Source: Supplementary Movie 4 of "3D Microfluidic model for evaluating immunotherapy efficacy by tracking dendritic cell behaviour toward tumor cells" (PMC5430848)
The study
The authors build a microfluidic chip in which a central chamber of human dendritic cells is joined by narrow channels to side chambers holding colorectal cancer cells (SW620) in type I collagen gel. They use it to study how the dendritic cells behave toward untreated or drug-treated cancer cells.

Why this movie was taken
It views the tumor space in three dimensions. Green: IFN-DCs, dendritic cells made from human blood monocytes with interferon-alpha and GM-CSF, labelled with the membrane dye PKH67. Red: SW620 cells treated with romidepsin plus interferon-alpha (RI), labelled with PKH26. One panel, a 3D reconstruction from wide-field stacks of 100 planes 1 µm apart; the pale lines are probably the edges of the rendered volume. The legend gives one stack every 15 min, the methods every 5 min. No clock or scale bar is seen in the two frames checked. The file has 483 frames but only about 54 distinct ones, and its first and last frames look the same.

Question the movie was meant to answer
What do the dendritic cells do over time in the 3D space containing drug-treated cancer cells, and in which directions, if any, do they move?

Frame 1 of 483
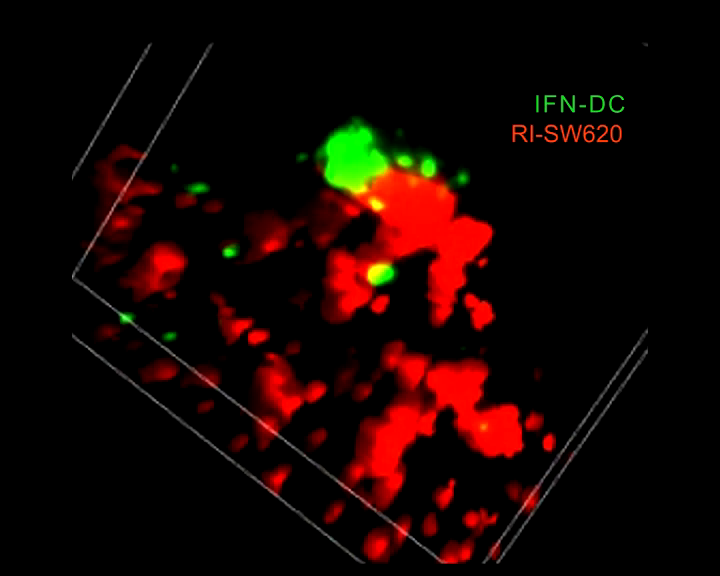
Two living populations share a type I collagen gel: SW620 colorectal cancer cells pretreated with romidepsin plus interferon-alpha (PKH26), and human monocyte-derived IFN-DCs (PKH67), which by the chip's design probably entered through narrow channels from the central chamber. Romidepsin blocks histone deacetylases. In other work on SW620 cells, adding interferon-alpha increased romidepsin-induced release of the danger signal HMGB1, while surface calreticulin and the strongest uptake by IFN-DCs needed azacitidine as well (PMC5041985). Dendritic cells can follow chemokines and danger signals by amoeboid crawling through collagen, then engulf dying cells and process their antigens for T cells. The movie asks whether the IFN-DCs move directionally here and what they do on arrival.

Some IFN-DCs are already among the tumor cells. The largest PKH67 mass, probably several clustered cells, abuts a large tumor aggregate, with smaller bodies along the same border; scattered others, perhaps single cells or fragments, lie among the sparser cancer cells. The tumor cells form irregular clumps and small separate bodies, some possibly debris of dying cells. One rounded IFN-DC beside a clump carries both dyes on one side, suggesting close contact or early uptake, though overlap in depth or dye transfer could look the same. A single frame cannot show migration.

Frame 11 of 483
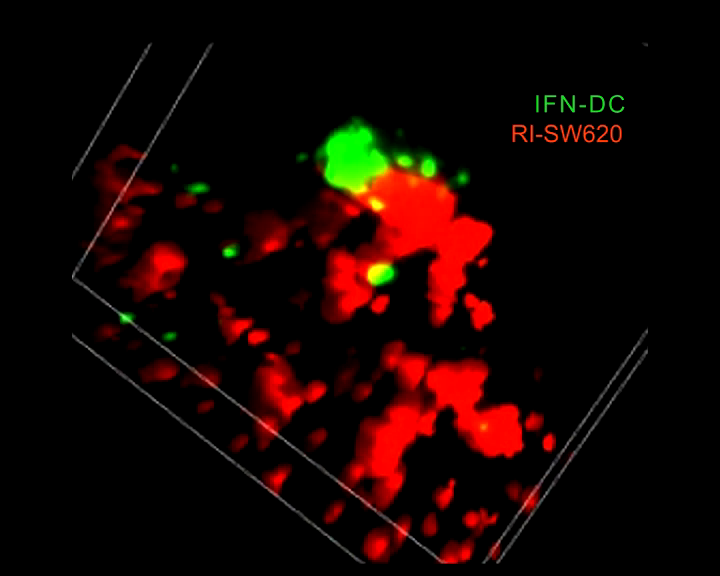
Neither the IFN-DCs nor the treated SW620 cells visibly change over this interval. The large PKH67 mass keeps its outline against the tumor aggregate, the small bodies along that border and the scattered ones stay in place, and the rounded IFN-DC beside the clump keeps the same two-dye pattern.

This stillness says little about how motile or firmly attached the dendritic cells are. The file repeats each image many times, so these frames probably show a single time point and no real time has passed. It also leaves open whether the doubly labelled cell is taking up tumor material or only overlaps it in depth.

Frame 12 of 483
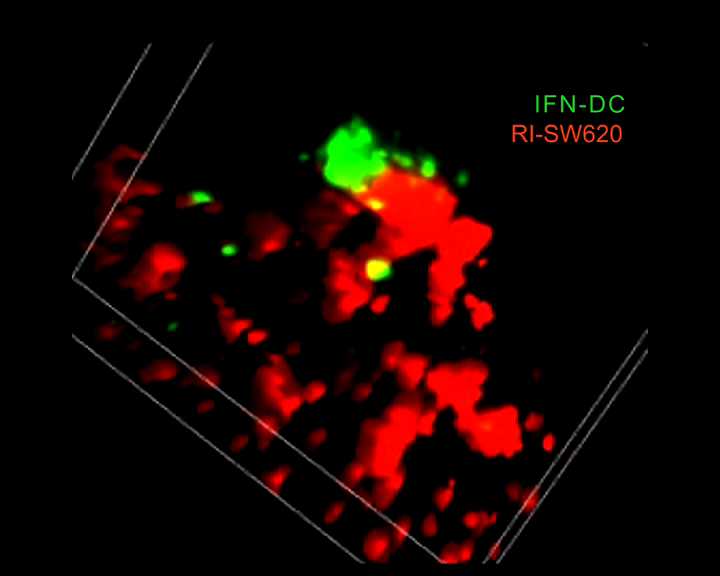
The IFN-DCs are now seen to be motile, while the treated SW620 cells hold their places in the gel. Because the tumor cells stay fixed, drift or a turn of the view cannot explain the dendritic cell shifts. This is probably the first new stack, 5 or 15 min on, which supports reading the earlier stillness as repeated images.

One scattered IFN-DC shifts by about half its length and now lies against a small tumor body, while its nearest neighbour barely moves. Near the volume edge, one small PKH67 body shifts slightly and another almost disappears, perhaps by leaving the rendered depth. The large mass becomes more ragged, and a small body beside it flattens, probably through actin-driven shape change.

The doubly labelled IFN-DC edges toward its clump and shows more dye overlap. That fits tighter contact or overlap in depth at least as well as uptake. One step cannot establish chemotaxis.

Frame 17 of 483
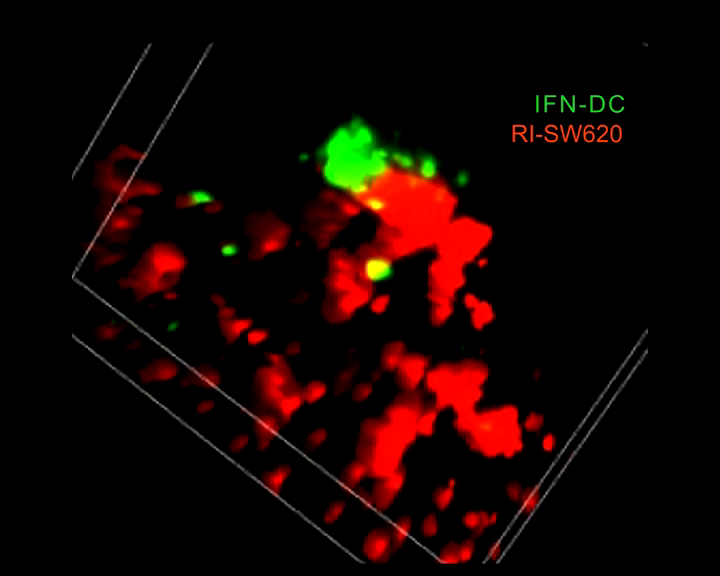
Neither the IFN-DCs nor the treated SW620 cells visibly change here. The IFN-DC that moved last time still lies against its small tumor body, the large PKH67 mass keeps its ragged outline, and the doubly labelled cell shows the same dye overlap. This is probably the same stack repeated, so the pause is no evidence that the dendritic cells have stopped or formed stable contacts, and the overlap still cannot separate uptake from contact or depth.

The earlier shift therefore probably took one stack interval. If that IFN-DC averages roughly 10 µm across, which is a guess without a scale bar, its step was about 6 µm, or about 0.4 µm/min at 15 min per stack and 1.2 µm/min at 5 min. Either value fits slow crawling. In other work, immature dendritic cells alternate fast runs with slow phases in which they capture antigen (PMC4491822), so slowness alone does not separate directed from random movement.

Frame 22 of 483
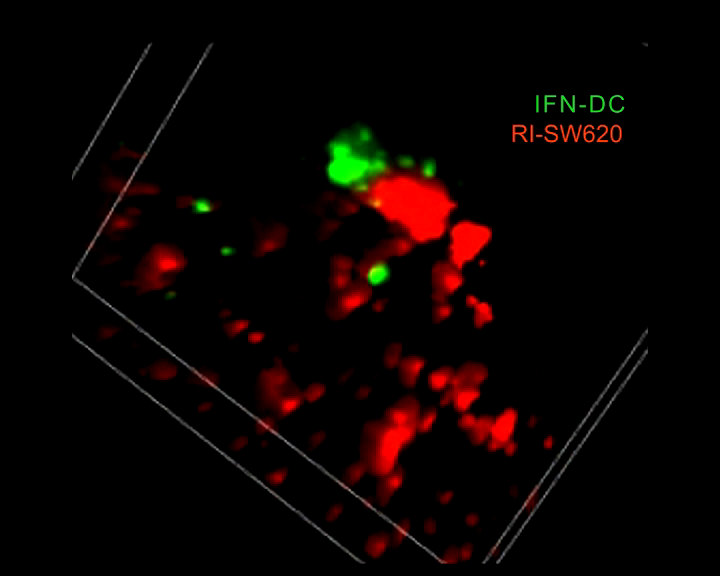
The scattered IFN-DCs keep moving locally while the treated SW620 cells hold their positions, probably one stack later. The IFN-DC that had reached a small tumor body rounds up and shifts by about half its width but stays beside it, and its nearest neighbour hardly moves. A faint body near the volume edge may have crawled several of its own widths, or one cell may have left the rendered depth as another entered. These steps share no clear direction.

PKH26 dims across the whole field at once, so the clumps break into separate bodies without moving. Bleaching, focus or rendering explains this better than synchronous tumor death or dispersal. PKH67 also weakens in part of the large mass, so its smaller bright core need not mean that IFN-DCs left.

The doubly labelled IFN-DC stays beside its clump but loses most of its overlap as PKH26 dims. This weakens my earlier suggestion of uptake and favours overlap with bright neighbouring signal, though faint internal material could be hidden.

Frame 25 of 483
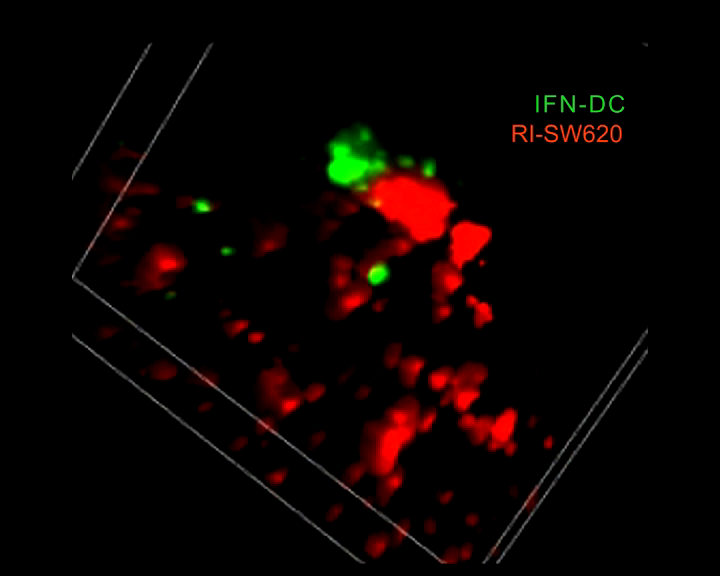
Neither the IFN-DCs nor the treated SW620 cells visibly change over this interval. The IFN-DC beside the small tumor body keeps its rounded shape, the large PKH67 mass keeps its smaller bright core against the aggregate, and the formerly doubly labelled cell still shows only a trace of overlap. This is probably the same stack repeated, so the stillness is not evidence that the dendritic cells have arrested on the tumor cells.

The weaker PKH26 signal also persists, but a repeated image cannot show whether the loss is lasting. PKH26 sits in membrane lipid and, in other work, stays with cells for days, so a sudden drop shared by the whole field is unlikely to be the tumor cells shedding dye. If the signal recovers in a later stack, focus or rendering was the likely cause; a continued decline would fit bleaching better.

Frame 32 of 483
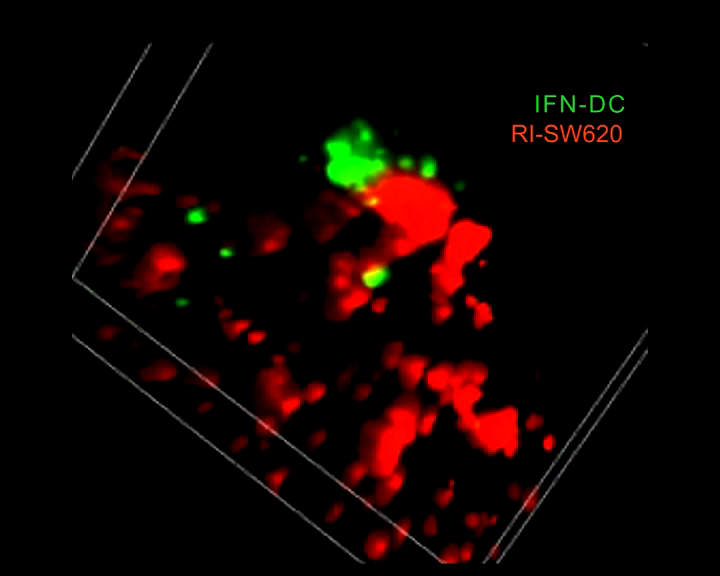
One IFN-DC now shows a short directed run while the treated SW620 cells stay anchored, probably one stack later. The roaming cell slides most of its width off its small tumor body toward a larger clump, its third step in nearly the same direction; together they carry it more than its own length in an almost straight line. The contact was therefore probably brief, unless the two only overlapped in depth. Its neighbour barely moves, and the faint body near the volume edge shifts the other way, away from that clump. One cell may be following a local cue or simply persisting in its heading, but the IFN-DCs show no shared chemotaxis.

PKH26 recovers across much of the field and the clumps merge again in place, so most of the dimming was focus or rendering, not tumor cell loss. Recovery is only partial, so some bleaching may be mixed in. PKH67 also strengthens in the large mass and small bodies near it, so its apparent regrowth need not mean recruitment.

The doubly labelled IFN-DC elongates and edges toward its clump as its overlap returns. Because the overlap follows overall PKH26 brightness, its earlier loss should not have counted against uptake; contact, uptake and depth overlap all remain possible.

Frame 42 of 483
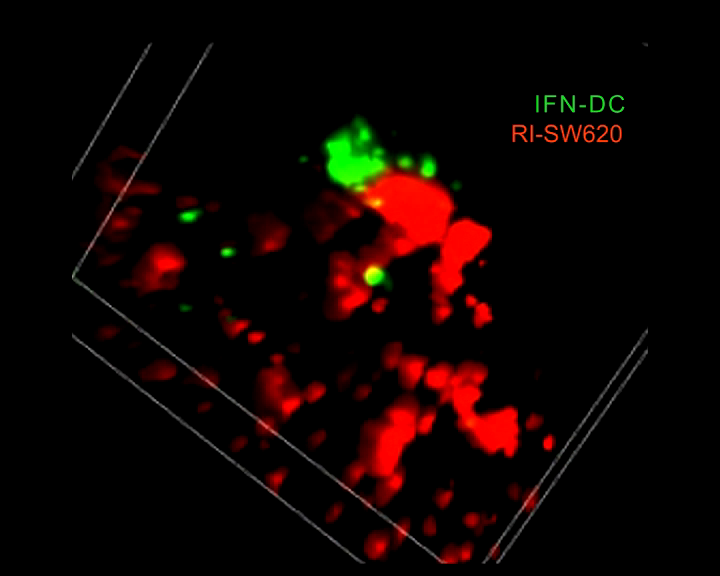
The IFN-DCs are now changing shape more than travelling, probably over one stack interval, while the treated SW620 cells stay in place. The doubly labelled IFN-DC draws into a compact, round body against its clump, leaving a faint PKH67 tail on the side facing away. That could be a trailing rear being pulled in by actomyosin contraction, or a second, dimmer cell at another depth. PKH26 is about as bright as before, and both dyes still share roughly two thirds of the smaller body. The contraction therefore fits a cell rounding up against its clump and gives no sign of added uptake.

The IFN-DC that had slid off its small tumor body stretches out and shifts about half its width away from the doubly labelled cell, with no sustained approach to the large aggregate. Its neighbour barely moves, and a faint PKH67 spot appears beside a tumor pair, perhaps a cell entering the rendered depth. These moves favour local probing over shared chemotaxis.

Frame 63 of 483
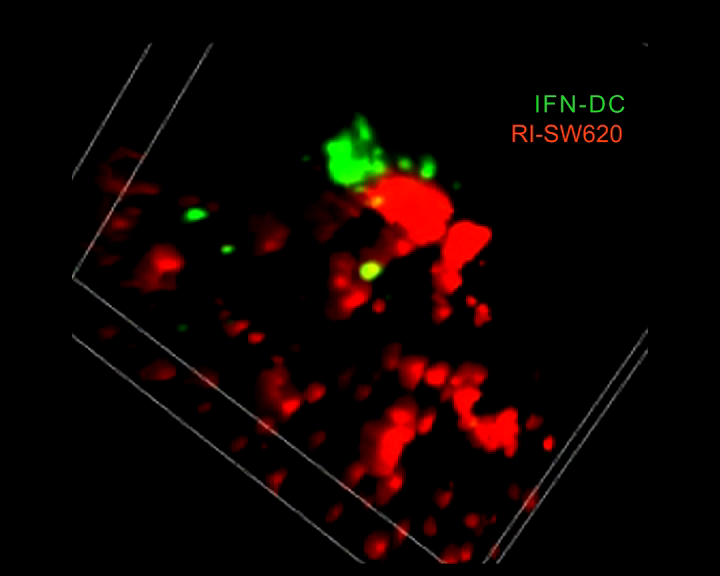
The doubly labelled IFN-DC now carries both dyes across its whole body, probably over two stack intervals. Its faint tail first disappears except for a tiny speck, consistent with rear retraction or a second cell leaving the depth; the body then flattens and edges farther into the clump. PKH26 is no brighter elsewhere, and the equally bright roaming IFN-DC shows almost none, so general brightening or simple bleed-through is unlikely. The IFN-DC's PKH26 also looks stronger than that of the clump edge beside it. Uptake of tumor membrane, or dye transfer by close contact, therefore gains weight over chance overlap, though a tumor cell in line with it remains possible.

The roaming cell's neighbour, which barely shifts, also carries weak PKH26 with no tumor cell visible around it, as it has since the start. It may hold tumor material taken up earlier, or be a doubly stained fragment. The other IFN-DCs share no heading: the roaming one reverses by about half its width, and the faint one near the volume edge moves in two steps away from the large aggregate. The SW620 cells stay in place, so this still favours local searching, with one cell apparently engaged.

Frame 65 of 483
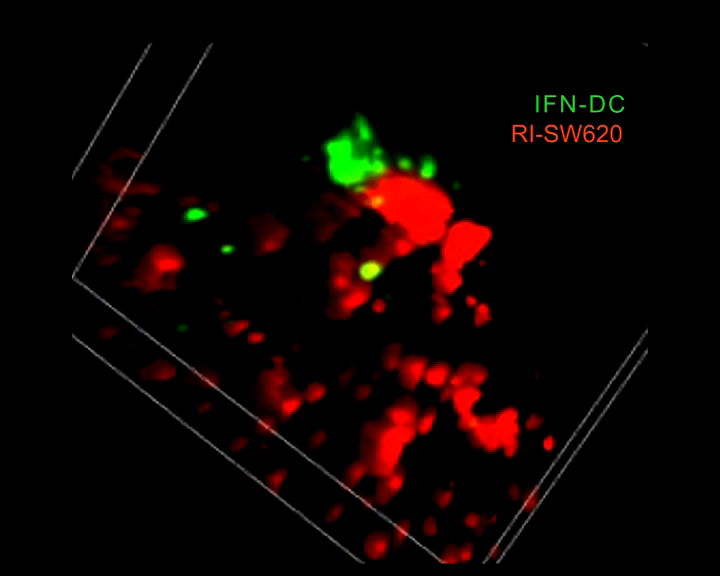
Neither the IFN-DCs nor the treated SW620 cells visibly change here. The doubly labelled IFN-DC keeps its place and shape against its clump, and the roaming cell, its neighbour and the large PKH67 mass stay as they were. This is probably the same stack repeated, so it does not show that the engaged cell has arrested or formed a lasting contact.

PKH26 covers nearly all of this IFN-DC and is strongest in the middle of its body. That would fit tumor material held inside the cell, as after phagocytosis, but blur is too great here to tell internal material from dye on the surface, and a tumor cell in line with it is still possible. If the two dyes later move together away from the clump, uptake or transfer would gain real support; if they separate, overlap would be the better explanation.

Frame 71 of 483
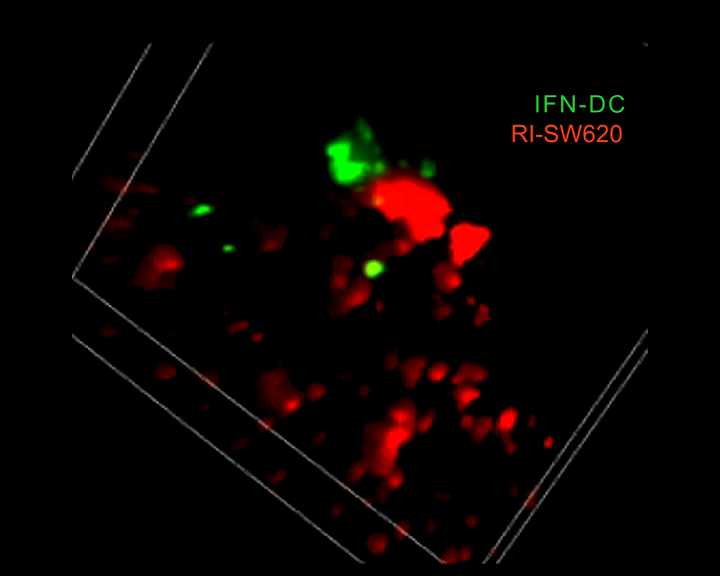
The doubly labelled IFN-DC keeps tumor dye across its body while shifting slightly, which strengthens the case that it has taken up SW620 membrane or acquired its dye. It rounds up and moves about a fifth of its width away from the neighbouring clump, toward the large aggregate. Its PKH26 moves with it while the clump stays put, leaving a PKH67-only rim on the side away from the clump. PKH26 dims across the field, as it did once before. That earlier dimming nearly erased this cell's overlap, but now much of it remains, so the cell probably carries more tumor dye than it did then. The shift is small, however, and a tumor cell in line with it is not ruled out.

The roaming IFN-DC stretches and moves about a third of its width, broadly toward the large PKH67 mass; its neighbour barely moves. These short steps still show no sustained shared heading. The large mass loses its dimmer parts and the faint cell near the volume edge vanishes, but weaker PKH67 display could explain both without cells leaving.

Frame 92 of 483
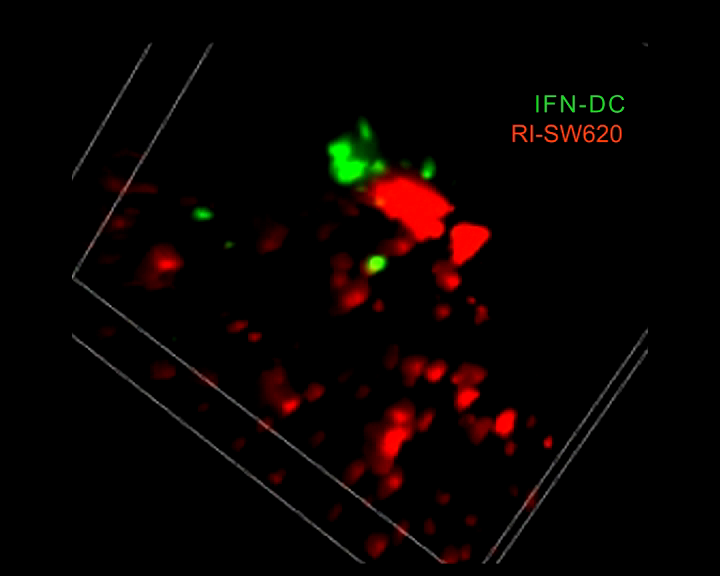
The doubly labelled IFN-DC is shifting off its clump, and the two dyes begin to separate, which weakens my case for uptake. Over probably two stack intervals it moves about a third of its width toward the large aggregate, mostly in the second. PKH26 first brightens across the field, yet this cell's overlap shrinks toward the clump side, so dimming cannot explain the change. When the field dims again, most of the body looks PKH67-rich, with tumor dye strongest at the clump-facing edge. A tumor cell partly in line with it, or a trailing tether of contact, would fit. Some overlap moves with the cell, so ingested material shifted to its rear is still possible.

The roaming IFN-DC shortens and shifts slightly away from the large mass, reversing its last step. Its neighbour fades while the large mass stays bright, so it may be leaving the rendered depth. The SW620 cells stay put, and the IFN-DCs still share no sustained heading.

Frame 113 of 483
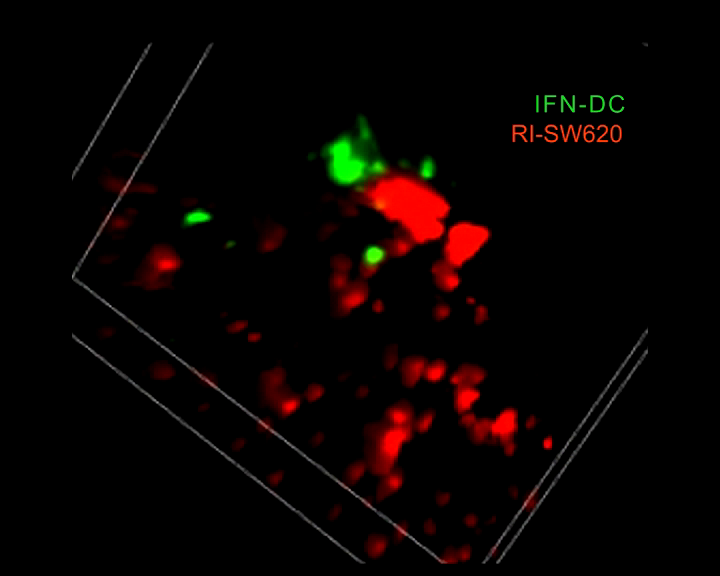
The doubly labelled IFN-DC pulls away from the clump, and its tumor signal splits. Over probably two stack intervals the cell moves about half its width toward the large aggregate, rounded and rich in PKH67. A dim PKH26 body, previously partly hidden under it, stays in place, so much of the earlier overlap was a stationary SW620 body touching the cell or lying in line with it. The cell nevertheless still shows dim PKH26 across its body, well above what its new site showed before it arrived, so some tumor dye appears to have moved with it. That dye weakens in the second interval although the field does not dim much. A nibble of tumor membrane, as in trogocytosis, or an adhering fragment would fit; engulfment of the whole body would not, since it remains.

The cell's last few steps have kept a similar heading, but the path is too short to establish chemotaxis. The roaming IFN-DC dims, then brightens and elongates, moving slightly farther from the large mass. Its faint neighbour remains in place. A faint PKH67 spot appears beside the large mass, perhaps a cell or protrusion entering the rendered depth.

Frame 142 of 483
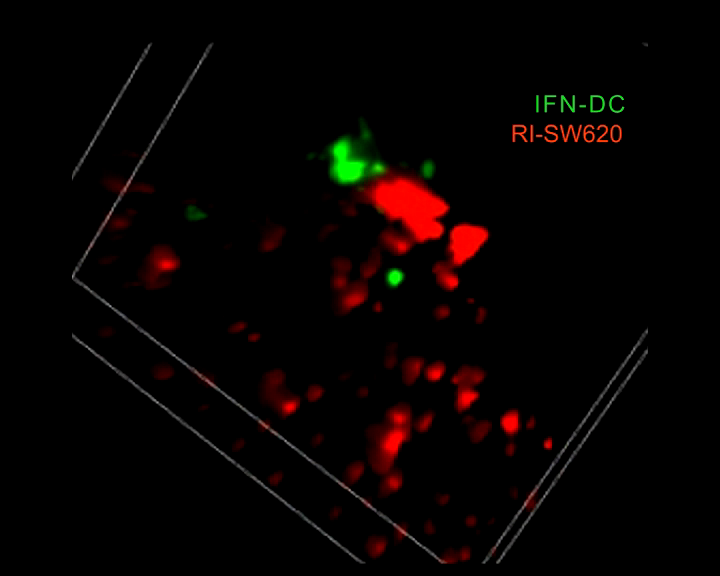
The formerly doubly labelled IFN-DC has now detached from its clump and turned away from the large aggregate, probably over three stack intervals. It first stretches toward a small tumor body at the aggregate's edge, then rounds up and veers past it, and finally moves nearly a full cell width into open gel, its largest step here. This stretch-and-round sequence fits amoeboid crawling, with front extension followed by actomyosin contraction. The turn weakens the sustained heading I noted earlier and favours probing of successive tumor cells, though a cue from elsewhere remains possible.

The cell now shows PKH67 with no visible PKH26, while the dim SW620 body it covered stays behind. The weak tumor dye that had moved with it fades during the first interval and is gone after the second, so it was probably a small or surface-held fragment that was shed, or became too faint or too deep to display. Engulfment of the whole tumor body is not what happened; a small nibble could still be hidden.

The roaming IFN-DC dims, brightens and dims again almost in place, so depth or focus is likelier than death or departure. Most SW620 cells stay fixed.

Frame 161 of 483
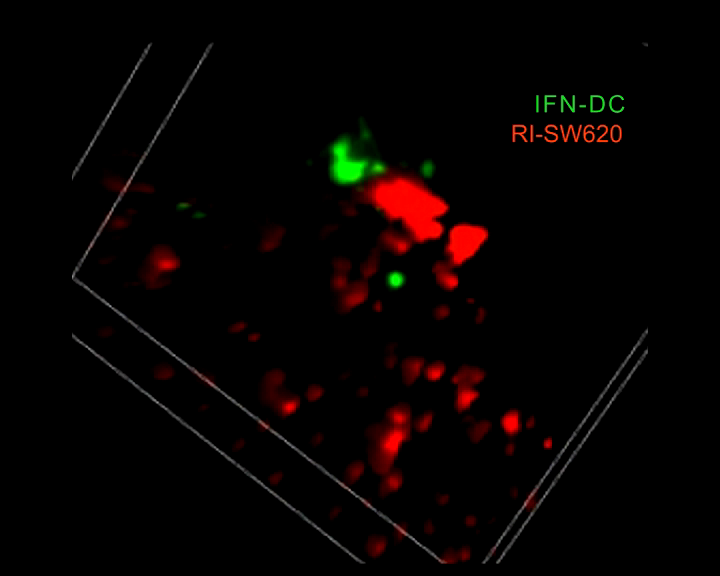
The IFN-DC that left its clump has nearly stopped in open gel, rounding up fully and drifting only about a sixth to a fifth of its width farther from the large aggregate, in what is probably a single stack step. After its previous step of nearly a full cell width, this fits the stop-and-go rhythm of amoeboid crawling, with protrusions withdrawn before the next move. It still shows no PKH26 and touches no visible tumor cell, so contact with SW620 cells is not what holds it here.

The roaming IFN-DC, already dim, now appears as two smaller PKH67 spots; the one farther from the aggregate lies back beside the small tumor body it had touched near the start. The cell may have stretched until its thin middle fell below display; two cells at different depths, or fragmentation, would look alike. The outer spot has a hint of PKH26, which may belong to that tumor body and is too faint to call uptake.

The large mass and the SW620 cells stay put, and the IFN-DCs show no shared approach to the tumor cells.

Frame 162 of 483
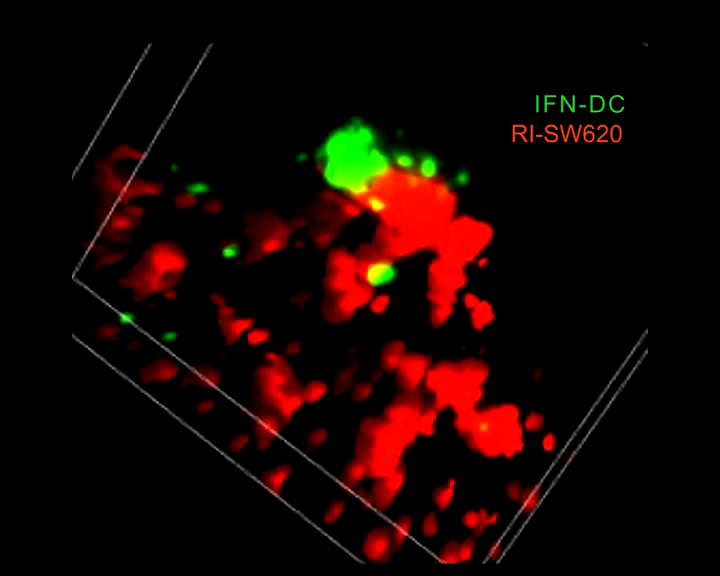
This abrupt change is probably the movie restarting, not the IFN-DCs and SW620 cells responding together. The doubly labelled IFN-DC is back against its clump with dye overlap on one side, the scattered IFN-DCs are at their starting sites, and the large PKH67 mass regains its full outline as PKH26 brightens everywhere. So many independent cells would hardly retrace their paths in one step, and this return is no evidence of renewed contact or uptake.

The file's length equals three runs of 161 frames, and one run holds only 16 time points, so it covers about 75 min at 5 min per stack or 3.75 h at 15 min.

Comparing the run's start and end, the doubly labelled IFN-DC finished less than about one cell width from where it began after a path nearly six times longer, which fits confined probing more than sustained chemotaxis. The roaming cell ended a little more than its length away, nearly all of it gained in its first three steps. Displayed PKH26 had fallen to roughly a third and PKH67 to roughly half, so some bleaching probably accompanies the fluctuations I blamed on focus or rendering.

